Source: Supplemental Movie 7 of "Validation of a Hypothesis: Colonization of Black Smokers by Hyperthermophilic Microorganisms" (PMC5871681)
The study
The authors mix hyperthermophilic Archaea with ground mineral material (lava, or material from a deep-sea black smoker chimney) and use high-temperature light microscopy and electron microscopy to examine how cells and solids interact.

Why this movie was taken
It is one of several recordings of live cells in the presence of solids. It shows Pyrococcus furiosus, a flagellated archaeon, with finely ground Icelandic lava (the strain is not stated for this movie). The sample is sealed in a rectangular glass capillary, 100 µm inner height, and filmed at the growth temperature, 95°C for this species. Unstained light microscopy, no fluorescent marker; final magnification 400-fold. Single panel, showing the complete screen between black side borders. The solids studied were about 3 to 20 µm; the paper describes types that look very bright and irregular, grainy grey to black, or black. Objects out of the focal plane are hard to judge. No clock or scale bar is visible; frame interval and duration are not stated for this movie.

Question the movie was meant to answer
How do the cells and the lava particles behave in each other's presence, and does either change position over time?

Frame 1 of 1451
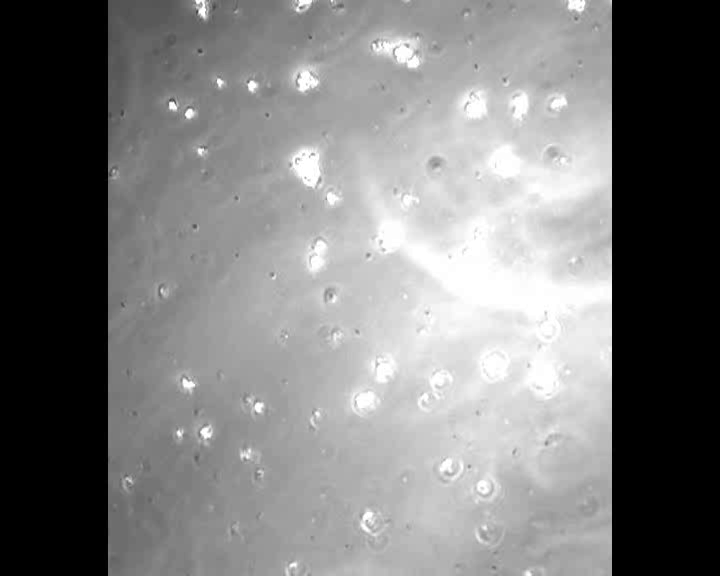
Pyrococcus furiosus is a fermenting, anaerobic coccus about 1 µm across that grows best near 100°C. In other work, it carries a polar tuft of archaella, ATP-driven rotary filaments that propel swimming and can also attach the cell to surfaces and to other cells. Holding the capillary at 95°C matters because these motors need a hot, energized cell. The experiment asks whether swimming cells meet, stick to or displace ground lava, which could offer a place to settle as rock does in their natural vents.

The cells are probably the small dark dots, about the size expected beside the much larger, bright, irregular lava grains. Most lie singly in the open fluid, so at this moment much of the population appears unattached, although tiny mineral fragments could look similar. Several dots also sit on or against the large, roughly triangular grain; these may be adhering cells, cells passing above or below it, or texture of the mineral itself. The grains are scattered singly and in small groups, and the ringed ones probably lie out of focus at other depths.

One frame cannot separate swimming from Brownian motion, drift or attachment. Active cells should travel independently of their neighbours, drift should carry neighbouring objects together, and attached cells should stay with their grain.

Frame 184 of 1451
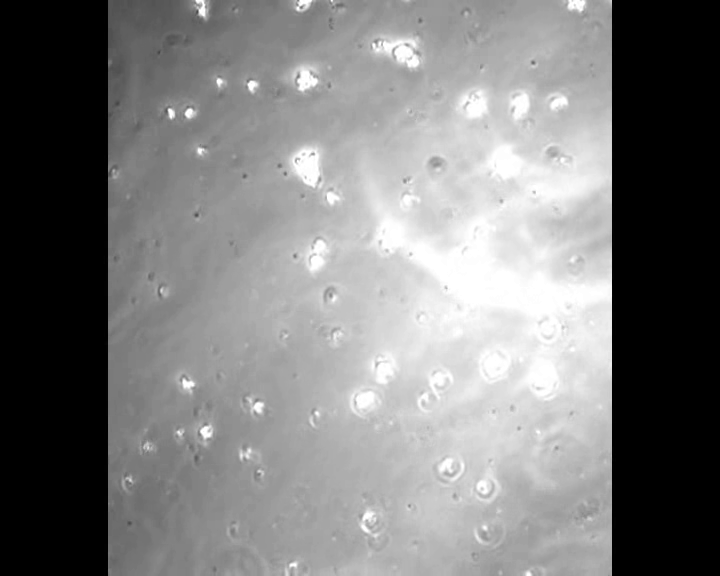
Some Pyrococcus cells are swimming: about a dozen trace straight or gently curved, evenly spaced paths in different directions, at roughly a third of a body length per frame or more. The rest jitter and creep slowly together, as Brownian motion plus weak drift would make them. Most lava grains hold position, so the field is not shifting as a whole.

One swimmer reaches lava. It crosses about a dozen body lengths to the outer member of the close pair, beyond the large triangular grain, hovers beside it for some twenty frames, then merges with its edge by about frame 70. This could be adhesion through archaella, though overlap in depth would look similar. That grain was already wobbling; about fifty frames later it shifts slightly more than its own width and draws level with its unmoved neighbour. The delay leaves the cell's role open.

Another small grain enters from the nearby edge after about frame 100 and travels steadily inward past stationary grains, faster than the free cells drift. Two probable cells linger just beside the triangular grain without clear contact. The dots on that grain stay in place.

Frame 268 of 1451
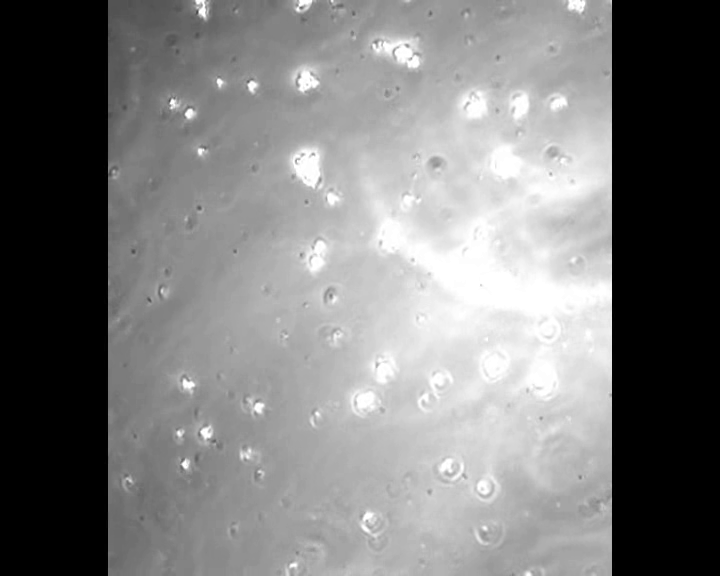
Two free cells have now come up against lava. The pair lingering beside the triangular grain closes on it in the first third of the interval; one moves along the edge to a corner of the broad end and slips onto its outline, the other stays against the adjoining flank, jittering. The drift pushes free cells toward this side, so the grain may simply catch them, but archaella can attach cells to surfaces and this could be the start of adhesion. The older dots on the grain do not move at all, which fits mineral texture better.

The small grain that entered late keeps travelling among stationary neighbours. It covers about four of its own widths along a bending path, turning between compact and grainy profiles, and ends beside another small grain. It outruns the nearby free cells and heads partly across their drift. Archaella of attached cells may be rolling it, but no driving cell is resolved; faster flow at its depth remains possible.

The moving member of the close pair swings back about one width, to roughly where it stood at the start. Some free cells swim in straight runs while others only jitter.

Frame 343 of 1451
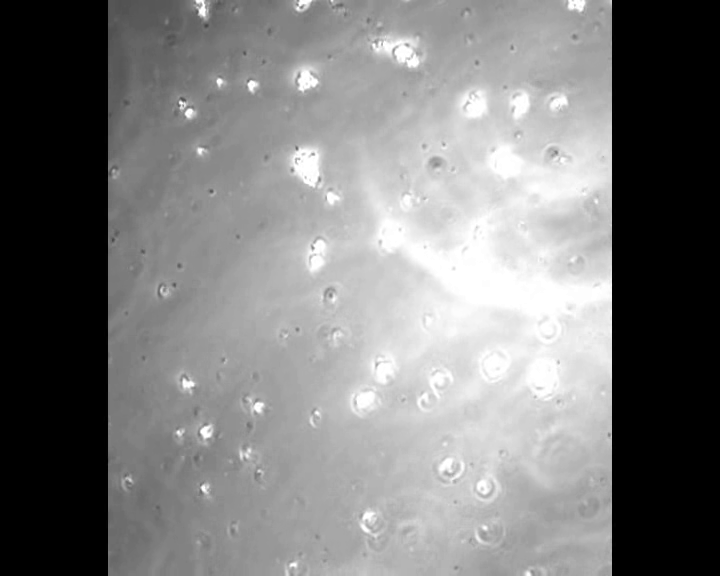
Contact between cells and lava now looks more than momentary at the triangular grain. One cell sits at a corner of its broad end and another on the adjoining flank through the whole interval, each jittering within about a body width or two while free cells drift on. They may be held by archaella or merely pressed there by the drift.

The small grain that entered from the edge keeps going, about three of its own widths, while its neighbours in the far cluster stay put. It fades to a ring-like profile and brightens again, so it probably tumbles or shifts depth. It moves obliquely: along the cells' drift on one axis but against it on the other. Simple transport by that drift therefore does not fit; attached cells driving it with archaella would, as would a different flow at its depth, and no driver is resolved.

The moving member of the close pair closes most of the gap to its stationary partner. Other contacts are brief: one dot beside a large rounded grain moves away by about a grain's width, and the dots beside a grain in the cluster also drift off.

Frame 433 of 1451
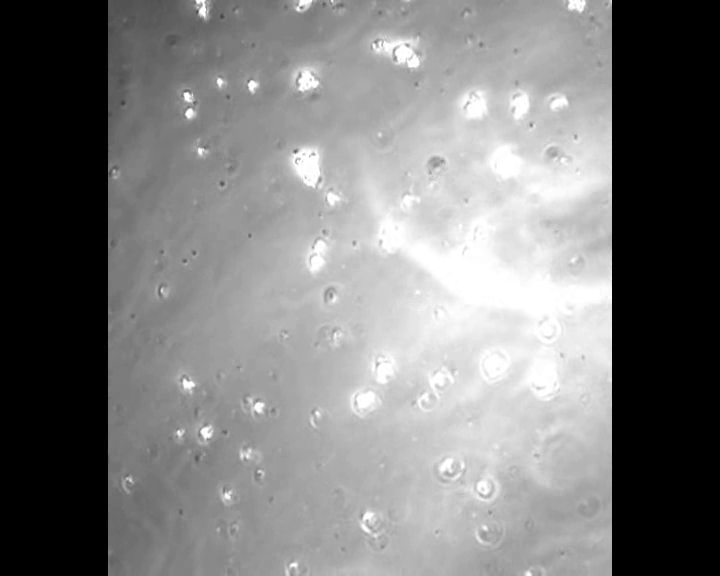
A cell stays at the corner of the triangular grain for the whole interval, jittering within about one body width while free cells drift several body lengths. That is the longest cell-lava contact so far and fits a cell tethered by archaella, though the drift pressing it into the corner could hold it too. The cell on the flank is lost from view about a third of the way through, either leaving or hidden by the bright grain.

The loose grain in the far cluster pauses briefly, then moves on by nearly two and a half of its own widths, changing profile as if turning or shifting depth. A probable cell drifting freely in the same region moves in a similar direction at a comparable pace, and several others farther off also appear displaced that way. Drift therefore accounts for most of this stretch; the pause suggests a brief catch on the glass, and no driving cell is visible.

The grain that had closed on its stationary partner now swings partly around it and reopens the gap. This differs from the cluster grain's path, so a local push, from archaella or thermal motion, remains possible. Most other grains stay put.

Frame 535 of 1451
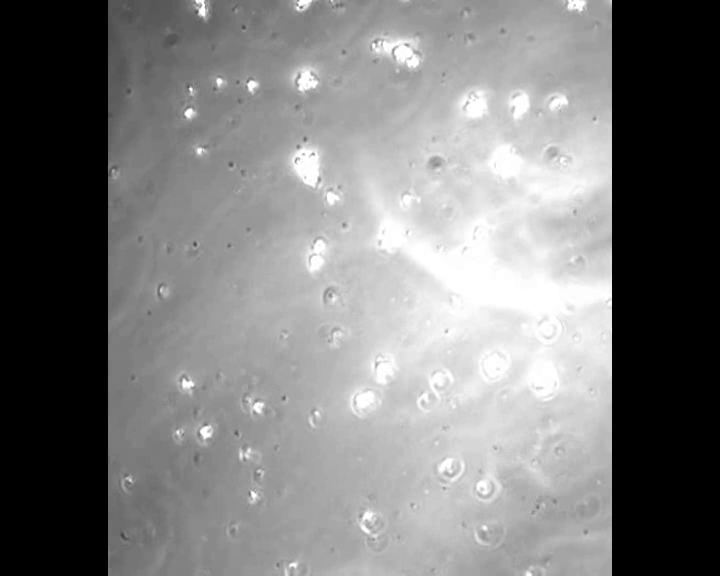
A cell apparently detaches from lava. Two dots are present at the corner of the triangular grain early on; after about frame 463 one creeps along the broad edge, lingers there, and by the end stands clear of it in open fluid. The other remains at the corner, sometimes merging with the grain's outline. Contact over so many frames followed by departure fits reversible attachment by archaella, though a cell merely held against the grain by drift and then slipping round it would look similar.

The loose grain in the far cluster keeps moving sideways by nearly three of its own widths and ends close to a stationary grain. Its progress is uneven, with a quicker shift, a near stop and renewed travel. A probable cell nearby creeps in the same direction but covers only about half the distance. This fits a weak current whose speed differs with depth, while the stop-and-go could come from contact with the glass or pulls from an unseen attached cell.

The close pair beyond the triangular grain separates further as one member shifts away and dims. Elsewhere several free cells swim in straight runs in different directions.

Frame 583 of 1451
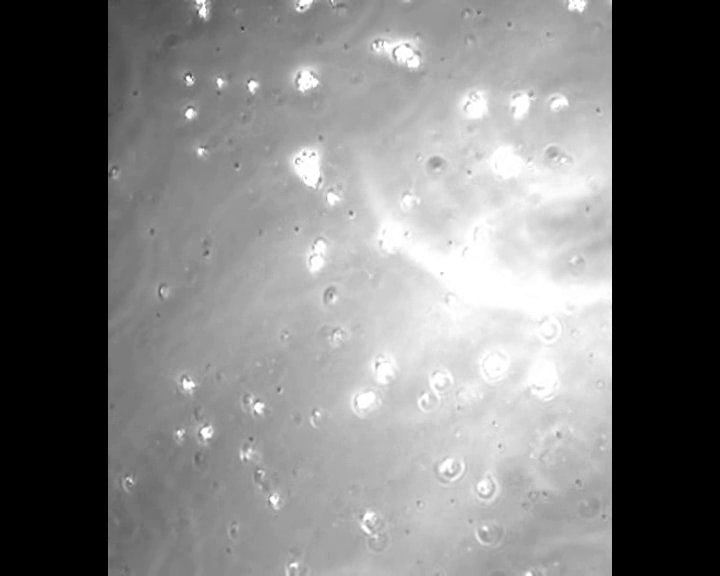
Something local seems to be driving the loose lava grain in the far cluster, because it outruns the drifting fluid around it. It travels another two of its own widths in short steps while neighbouring grains stay put. It also dims and brightens twice, so it is probably rolling or bobbing in depth. Several free probable cells creep roughly the same way but only about a third to a half as far, and the one nearest the cluster drifts obliquely in another direction. A weak current alone therefore fits less well, unless speed differs strongly with depth. An attached cell turning its archaella could produce such halting travel, but none is resolved.

Swimming is plain in other cells: several trace evenly spaced runs, and one path curves smoothly around a large bright grain without stopping. Beyond the triangular grain, the moving member of the close pair rests, shifts about one width farther from its fixed partner, regains brightness and stops. The cell that left the triangular grain moves on with the drift, while the other still lingers at the corner, so its contact continues.

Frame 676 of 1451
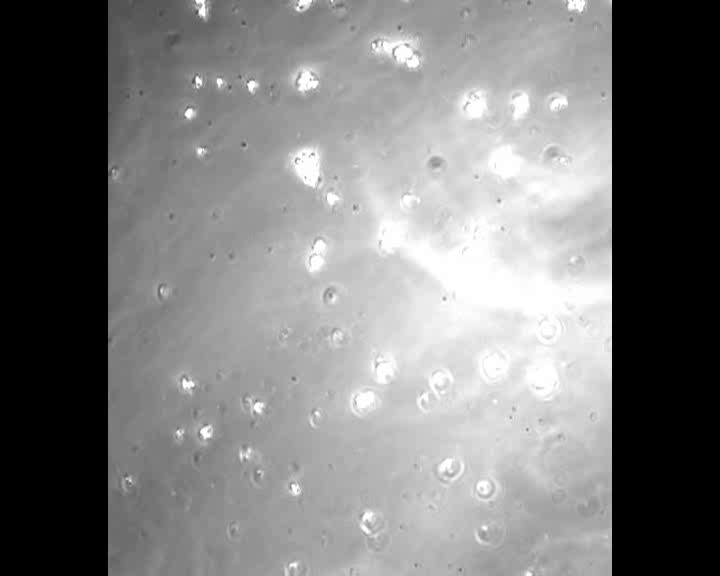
A weak current now explains much of the travel of the loose lava grain in the far cluster, and my last note's claim that it outran its surroundings looks too general. The grain barely moves for about the first half, then advances obliquely in steps, covering roughly two of its own widths and leaving its stationary neighbours. The probable cell in open fluid nearest its path ends displaced in a similar direction by about three-quarters of that distance, jittering on the way; another far from it shifts likewise. Such halting travel within a shared drift suggests a grain that intermittently touches the glass, though an attached cell turning its archaella could still add pulls. None is resolved.

Beyond the triangular grain, the former member of the close pair, now in line with a row of small fixed grains, moves nearly one width toward the nearest of them and stops short of it, again a brief, local slip or push.

The cell at the corner of the triangular grain is last seen there about a third of the way through, ending a contact of several hundred frames. Whether it left or slipped over the bright grain is not visible.

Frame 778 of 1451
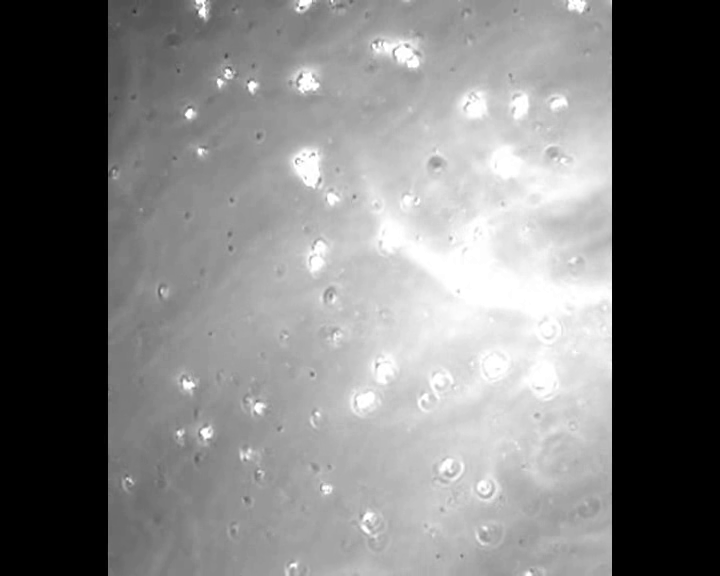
Two loose lava grains far apart now travel the same way over about the same distance, and drift of the fluid explains only part of it. The far-cluster grain covers about three of its own widths sideways, wobbling as it goes. Beyond the triangular grain, the small grain in the row passes its fixed neighbour and ends beside its far side, so the move I called a local slip or push last time was more likely the start of this longer journey.

Both grains advance fastest at the end, but the free cells as a group do not speed up with them; they keep the same slow oblique creep. A general surge of the fluid therefore does not account for the spurt. A flow confined to the grains' depth would, and so would thrust from the archaella of unseen attached cells, although two grains speeding up together favours a shared cause. A cell in open fluid between them covers only a little over half as far. A blurred probable cell accompanies the cluster grain without clear contact, then falls behind.

Most grains and the dots on the triangular one stay put.

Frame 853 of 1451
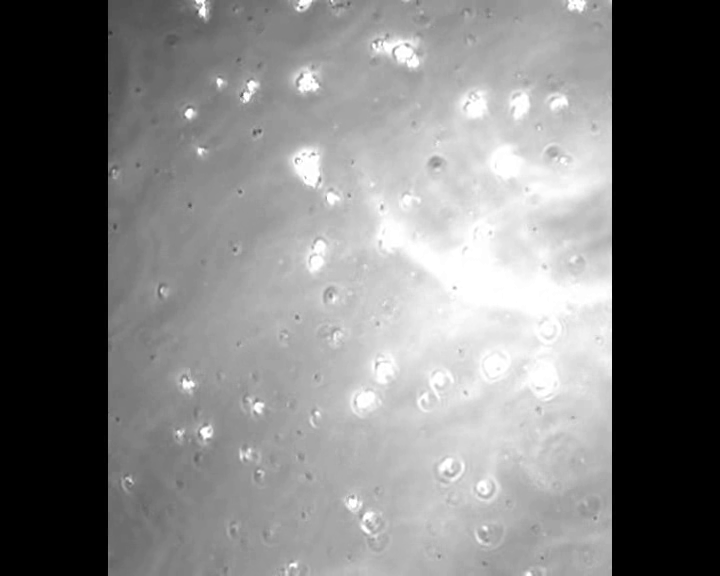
Shared drift explains the moving lava poorly here, because the free cells as a group almost stop drifting for much of the interval while both loose grains keep travelling. Beyond the triangular grain, the row grain leaves one fixed neighbour, crosses the gap to the next and swings partly around it, staying alongside while its profile changes as if it were turning. The far-cluster grain travels obliquely about three of its own widths and slows close to a stationary ringed grain.

Between them, one probable cell only jitters and another creeps in a different direction, covering far less distance. Others swim: one crosses open fluid near the row grain's side of the field by nearly twenty body lengths in some two dozen frames, so archaella are working in part of the population. Cells attached to the grains could be pulling and rolling them, though none is resolved; depth-dependent flow, with grains catching on the glass or each other, remains possible.

Late on, a second dot approaches the jittering cell and ends beside it, perhaps a brief cell-cell encounter or just overlap in depth. The dots on the triangular grain remain.

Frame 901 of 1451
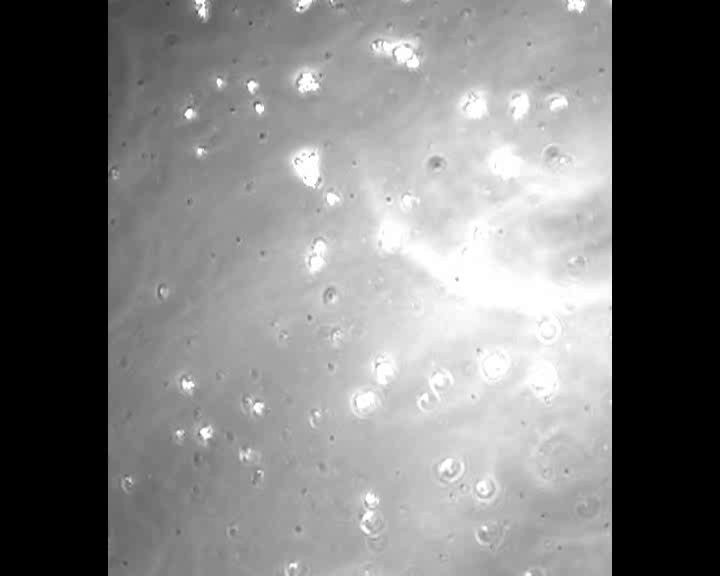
Both loose lava grains now move around fixed neighbours rather than straight past them, which favours a local interaction over a simple shared current. In the row beyond the triangular grain, the mobile grain stays close as it swings under its neighbour in the first half, then pulls clear and slows about one width away. The far-cluster grain moves about one width sideways, mostly in the first two-thirds, and stops against the ringed grain it was nearing. Attached cells turning or anchoring by archaella could do this, but none is resolved; weak flow deflecting grains around obstacles, with thermal rolling, would look similar.

The two probable cells that came together near the row separate: one stays within a few body widths while the other wanders off several body lengths. Another dot appears beside a second cell and also moves away. These look like chance passes or depth overlap, not lasting cell–cell attachment. The dots on the triangular grain largely remain.

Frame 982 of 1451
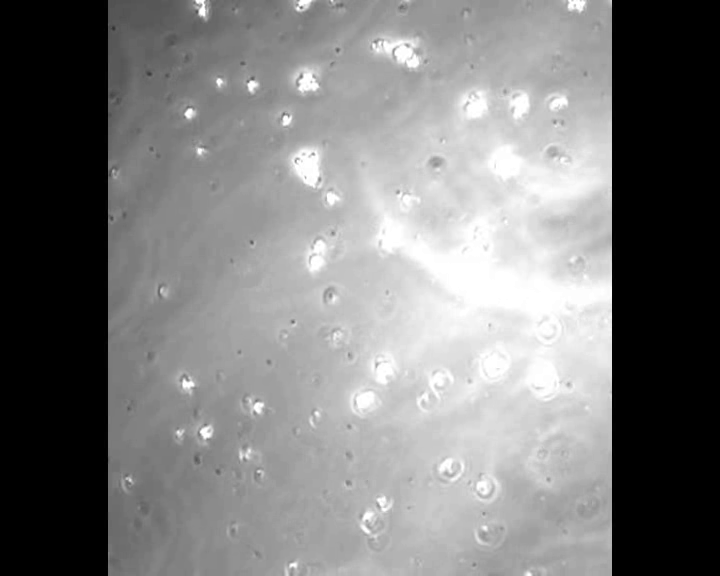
A free cell reaches a moving lava grain and appears to stay with it. It crosses about two grain widths toward the loose row grain, meets its edge around mid-interval, then travels with it until the two profiles merge. This could be adhesion, perhaps by archaella, though overlap in depth remains possible. The grain was already moving before contact, so this cell did not start it, and its progress afterwards is only somewhat steadier. It covers nearly three of its own widths, into the space between the rounded and triangular grains.

Other meetings are brief: dots come up to the edges of small fixed grains and of the large rounded grain and move off again. Several cells swim in open fluid, some on looping paths.

Some free cells creep the same way as the row grain along the drift, by about half to two-thirds the distance, but few share its slant across it, so drift contributes without explaining the whole path. The far-cluster grain rests against its ringed neighbour, then late on shifts about one width around it, more like a slip or local pull than steady flow.

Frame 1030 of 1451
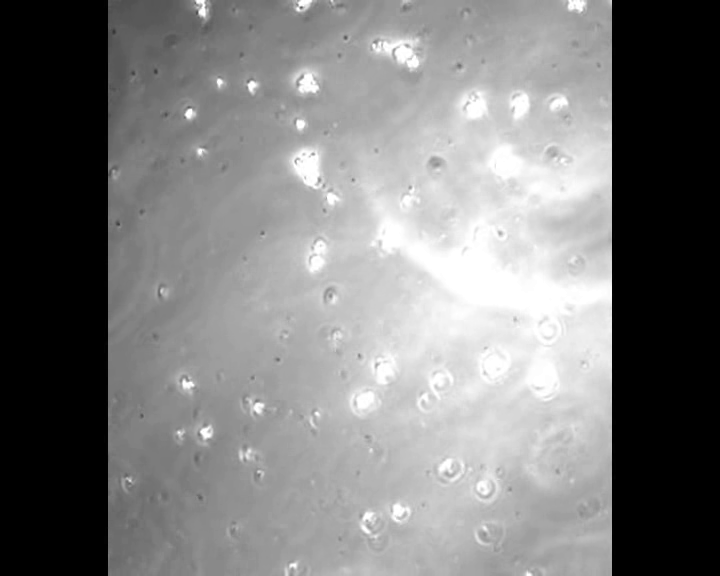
The drift runs faster than before and probably carries free cells and both loose lava grains toward the same side, but the grains follow their own oblique lines. Several widely separated probable cells shift sideways and away from the far cluster, whereas the cluster grain moves sideways the opposite way along that second axis. It pulls clear of its ringed neighbour by about one of its own widths, its profile alternating between compact and ring-like as if it were tumbling. That suggests rolling near the glass or pulls from an unseen attached cell, more than passive transport.

The row grain crosses about one and a half widths at a fairly even pace. A dark spot comes and goes on the edge away from where the cell arrived, and a similar spot was there before that contact, so it does not show that the cell stayed; the cell can no longer be told apart from the grain.

One probable cell near the large rounded grains jitters for the first half, then travels steadily sideways, farther than either loose grain, which is probably a bout of swimming. Another, beside a rounded grain, apparently leaves it, so contact there was only passing.

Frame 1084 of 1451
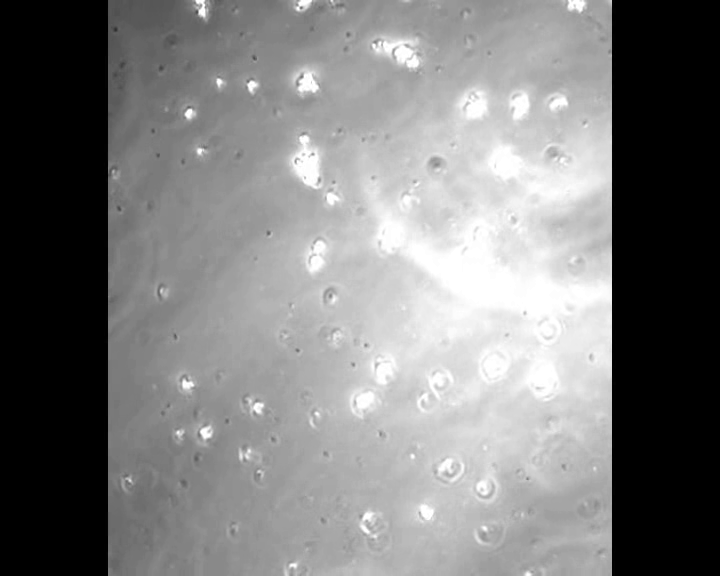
Shared drift now explains the far-cluster grain better than my last note allowed, because free bodies move the same way. The grain travels about one and a half of its own widths sideways, fades midway and brightens again as if tumbling. A small bright body nearby, perhaps an out-of-focus cell or mineral fragment, goes farther in that direction, and a close pair of probable cells covers about half the distance. Such a spread in speed fits flow that varies with depth. The pair stays together throughout, so it could be a dividing cell or two adhering cells.

The row grain behaves differently: it crosses that drift, advancing slightly more than one width until it lies against or very near the triangular grain. Cells attached to it could be driving it with archaella, though none is resolved and I cannot reliably follow the dot on its edge; rolling or local flow remain possible. The dots on the triangular grain largely stay put.

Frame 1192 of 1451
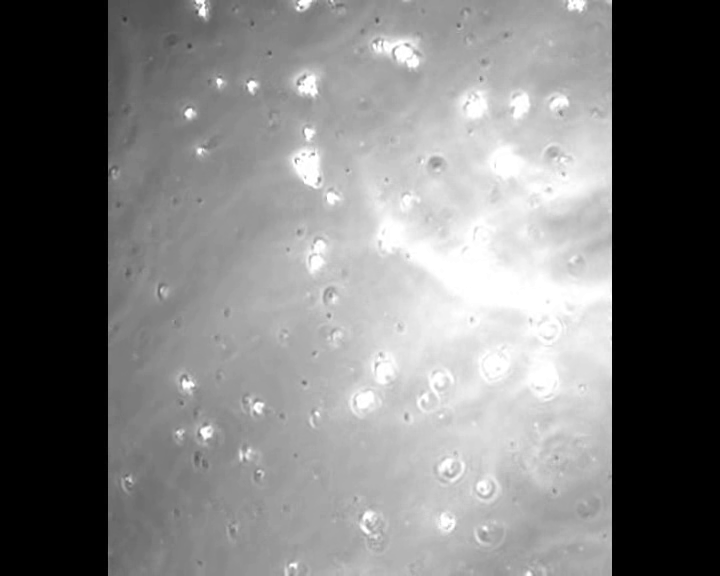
The lava grains' contact is reversible: the loose row grain does not stay on the triangular one. It nestles against the triangular grain's broad end, becomes almost indistinguishable from it around mid-interval, then reappears in the last third and ends clear of it by a narrow gap. If cells bridged the two, they did not hold; brief touching or overlap in depth is as likely. Its departure is directed away from the far cluster, as the drift of free bodies partly is, so no active push is required.

The far-cluster grain first follows drift and then departs from it. For about three-quarters of the interval it moves sideways much as a nearby probable cell and two small bright bodies do. It then stops advancing and begins to edge the opposite way along the other axis while free cells keep their course, dimming and brightening as if rolling. An unseen attached cell pulling through its archaella could produce this, as could rolling over uneven glass or a different flow near it. Stationary grains and the triangular grain's dots largely remain.

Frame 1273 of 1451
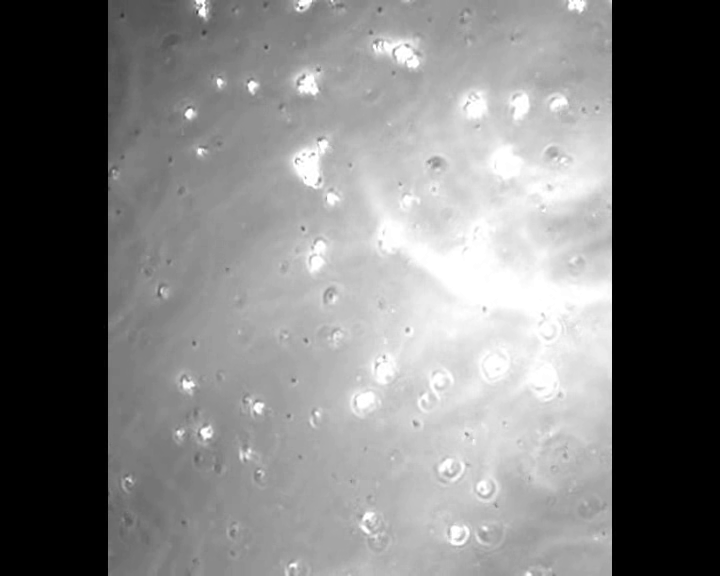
Both loose lava grains come up to larger stationary ones: the row grain returns to the triangular grain, which makes that contact look repeatable rather than permanent, while the far-cluster grain nears a second, larger ringed grain. The row grain first slides sideways along its narrow gap, dimming briefly as if it were rolling, then turns in toward the triangular grain and ends at a corner of its broad end, about two widths from where it began. The far-cluster grain first moves across the drift, fading midway before it brightens, then travels along it, covering about one and a half of its own widths and leaving only a small gap.

The probable cell pair and another free cell shift roughly along the drift but about half as far, so shared drift contributes. Yet a cell near the triangular grain only jitters while the row grain turns past it. Uneven flow near the glass could explain this, as could archaella of unseen attached cells; no driver is resolved. Several other cells swim in clear runs meanwhile.

Another probable cell sharpens into focus beside the fixed close pair and jitters there without clear attachment. The triangular grain's dots largely remain.

